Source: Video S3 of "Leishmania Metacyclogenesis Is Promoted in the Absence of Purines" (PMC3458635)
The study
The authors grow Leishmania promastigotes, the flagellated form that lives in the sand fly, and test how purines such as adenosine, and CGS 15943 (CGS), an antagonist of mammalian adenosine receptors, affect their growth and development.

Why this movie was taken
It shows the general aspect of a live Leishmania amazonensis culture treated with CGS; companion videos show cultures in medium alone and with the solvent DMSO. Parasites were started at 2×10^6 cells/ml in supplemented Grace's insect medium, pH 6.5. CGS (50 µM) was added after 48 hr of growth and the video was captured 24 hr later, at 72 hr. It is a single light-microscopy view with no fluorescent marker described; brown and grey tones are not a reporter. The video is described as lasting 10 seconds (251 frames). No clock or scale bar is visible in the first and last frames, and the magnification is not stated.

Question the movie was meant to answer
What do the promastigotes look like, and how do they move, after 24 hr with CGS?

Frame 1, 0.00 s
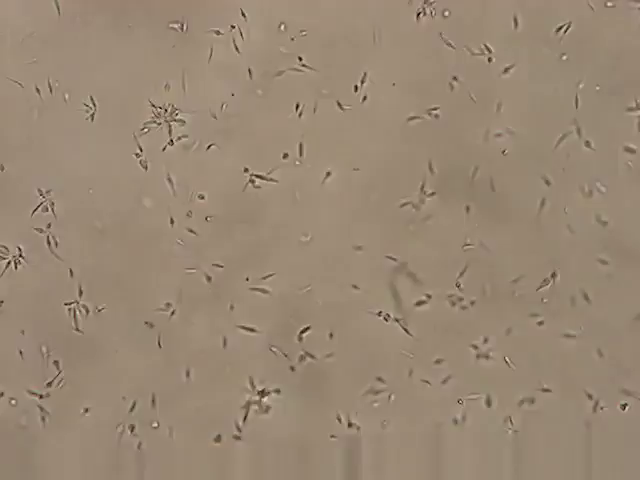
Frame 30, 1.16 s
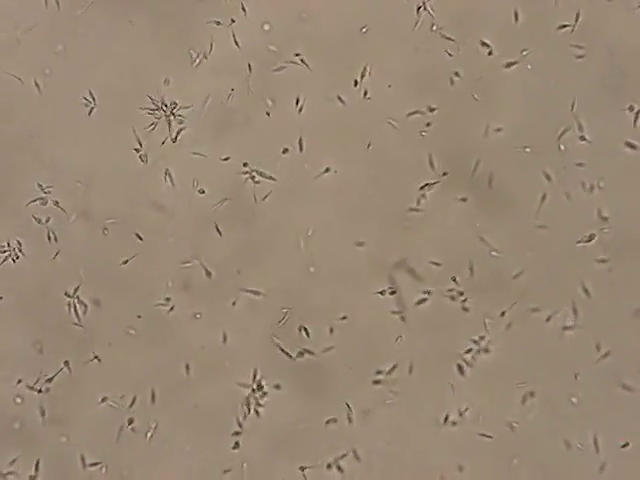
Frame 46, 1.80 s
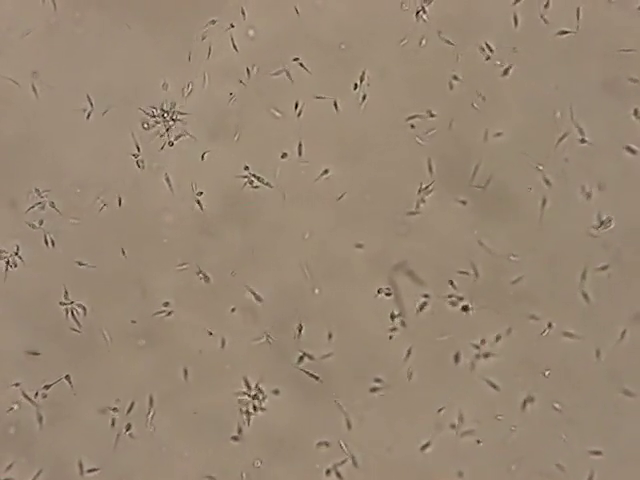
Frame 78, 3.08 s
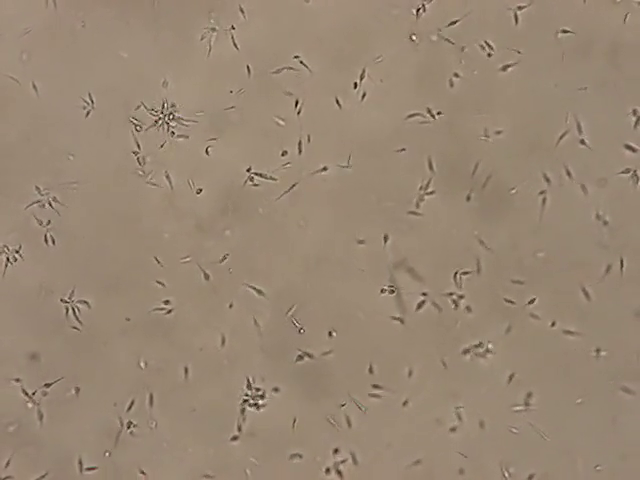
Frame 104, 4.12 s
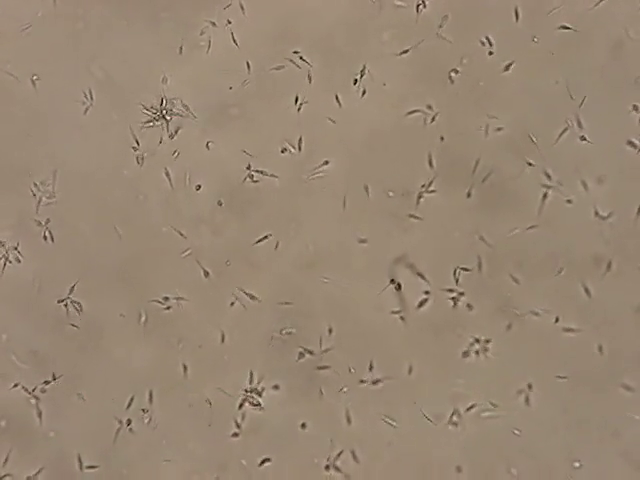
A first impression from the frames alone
Small round bright bodies travel slowly and steadily for seconds without looking like spindles. Seen: linking contact-sheet frames gives two long tracks. A bright dot or ring descends smoothly from 0.00 s and reaches the lower small group near 4.1 s. A similar ring rises up and left from 7.08 s, skirts the group left of the debris near 9.4 s and is beside a slender cell at 10.00 s. Both cover very roughly one and a half to two stout-cell lengths per second, slower than the vigorous spindle swimmers, and they go in nearly opposite directions while neighbours hold position, which argues against local flow. Inference: a spindle seen end-on should move mostly along the viewing axis, so long in-plane travel with a persistently round outline suggests a truly rounded, weakly propelled parasite, or a cell swimming above focus. The notes caught only fragments of these tracks. A motile round form after CGS could be a cell rounding under stress, a post-division form or a short-bodied stage. Links across 0.04-0.32 s gaps are my inference, and whether the two tracks are one body is unresolved.

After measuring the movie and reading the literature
Bright gliding dots are probably swimming parasites off focus
The two bright round dots gliding through this drug-treated Leishmania culture really move on their own and are most likely ordinary small, fast parasites seen tilted or out of focus, although neither of the two was ever seen to turn into a clear spindle.

No focus series, flagellar label or viability dye exists for this film, so the cause of the round outline is untested. What can be checked is the motion and the shape over time.

The first reader saw two small bright round bodies gliding for seconds and proposed rounded, weakly propelled parasites. Both move (2 of 2). The first was linked for 3.6 s along a straight 129-px path at 36 px/s. The second, followed from hand-set anchors, covers about 137 px in 2.9 s at about 47 px/s, with weak stretches where a swap is possible. Field drift was removed, and 141 straight movers show no common direction.

'Weakly propelled' fails for the second body, which is as fast as a typical spindle. As a group, round-looking movers are slower than elongate ones, 35 against 45 px/s, so the reader was partly right; lost axial motion could explain it but was not measured.

I favour ordinary short swimmers, tilted or off focus, at about 70%. Of 145 straight bright movers, 22 change between compact and elongate, and in at least 3 of 22 fast compact tracks the change is plain in image strips. The first body also sharpens from a blur and shows a thin line behind it for about half a second.

Several results go the other way. Neither reported body became a clear spindle (0 of 2). Seven of 22 compact tracks stay compact. Fast compact tracks are absent from both controls, and always-round movers number 9 of 145 against 0 of 48. Optics alone would predict some in controls, though control swimmers are few. Dark cells here are also shorter, 12.7 against about 17 px, and more often compact, 13% against 2%. So real shortness probably helps make the dots. With one film per condition, no CGS effect is claimed.

The source paper reports short, highly motile cells after CGS and asks viewers to note fast-moving small parasites. I found no mention of dots or speeds. Fig 1, which shows this experiment, has a few compact objects in both conditions. Figs 3, 4 and S2 were not opened. In L. mexicana, 3D tracking found metacyclics faster and straighter than procyclics, so cells leaving a thin focal plane are expected.

A truly compact swimming form, or body-first swimming by the first body, remains possible at about 18%. The finding adds tracks and outlines to cells the authors already described.

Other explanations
1. A truly rounded or very short swimming cell (stress form, post-division form or other stage), at least for track 2. About 20%. FOR: sharp oval rim, aspect about 1.35-1.6, never a spindle; 7 of 22 compact tracks stay compact; 9 of 145 straight movers always round against 0 of 48 in controls; compact dark objects 13% vs 2%. AGAINST: track 2 at 47 px/s is not weakly propelled; paper's bulk viability is no lower with CGS (Fig 1B), which does not speak for single cells; some other compact movers turn into spindles.

2. Passive debris, droplets or drift. About 3%. FOR: smooth and round. AGAINST: 129 and 137 px straight after drift removal, in opposite senses, with no common direction.

3. Linking of different objects. Unlikely for track 1 (90 consecutive frames spanned). Track 2 may contain a swap near 199-205 or 228-240; about 5-10% for that track.

4. Codec artefact. About 1%. Block smearing is at the bottom of frame 1 only in the frames viewed.

5. The line behind track 1 may belong to the static dark cell it passes. It starts beside that cell in frames 82-90, then its upper end leaves the cell and follows the dot. Unresolved.

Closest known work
Nearest: PMC3458635, the source (opened). Same culture and film; reports small fast cells after CGS. Left over: frame-by-frame tracks and the compact bright outline, which it does not mention.
PMC8238501 (opened in passages): 3D holographic tracking of L. mexicana; metacyclics swim at 29.5 um/s vs 18.3 for procyclics, in straight runs with sharp turns, bodies 8-10 um. Same: straight fast runs in three dimensions. Differs: species, no drug, calibrated; no bright dots in the passages read.
PMC7595685 (opened in passages): Leishmania swims forward with a tip-to-base beat and rotates with a base-to-tip beat. Bears on the line behind track 1; no trailing-flagellum translation in the passages read.
PMC4324811 (not opened; abstract opening only): size and other metacyclic criteria in L. amazonensis isolates.
Searches for rounded motile promastigotes gave no match in the openings seen.

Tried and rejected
Common drift: measured and removed; both tracks remain. Local flow: random directions, resultant 0.08. Weak propulsion: not supported for track 2; track 1 and round-looking movers as a group are somewhat slower. Co-moving averages of all 22 tracks for a flagellum: no consistent leading or trailing filament, which neither supports body-first swimming nor confirms a flagellated cell in every track. Checks returned no output and were rerun (12-14, 24-26). A CGS-specific round form: not claimed; one film per condition. Not done: swap check by eye on the 22 of 145 shape changers, and following the body between frames 106 and 178.

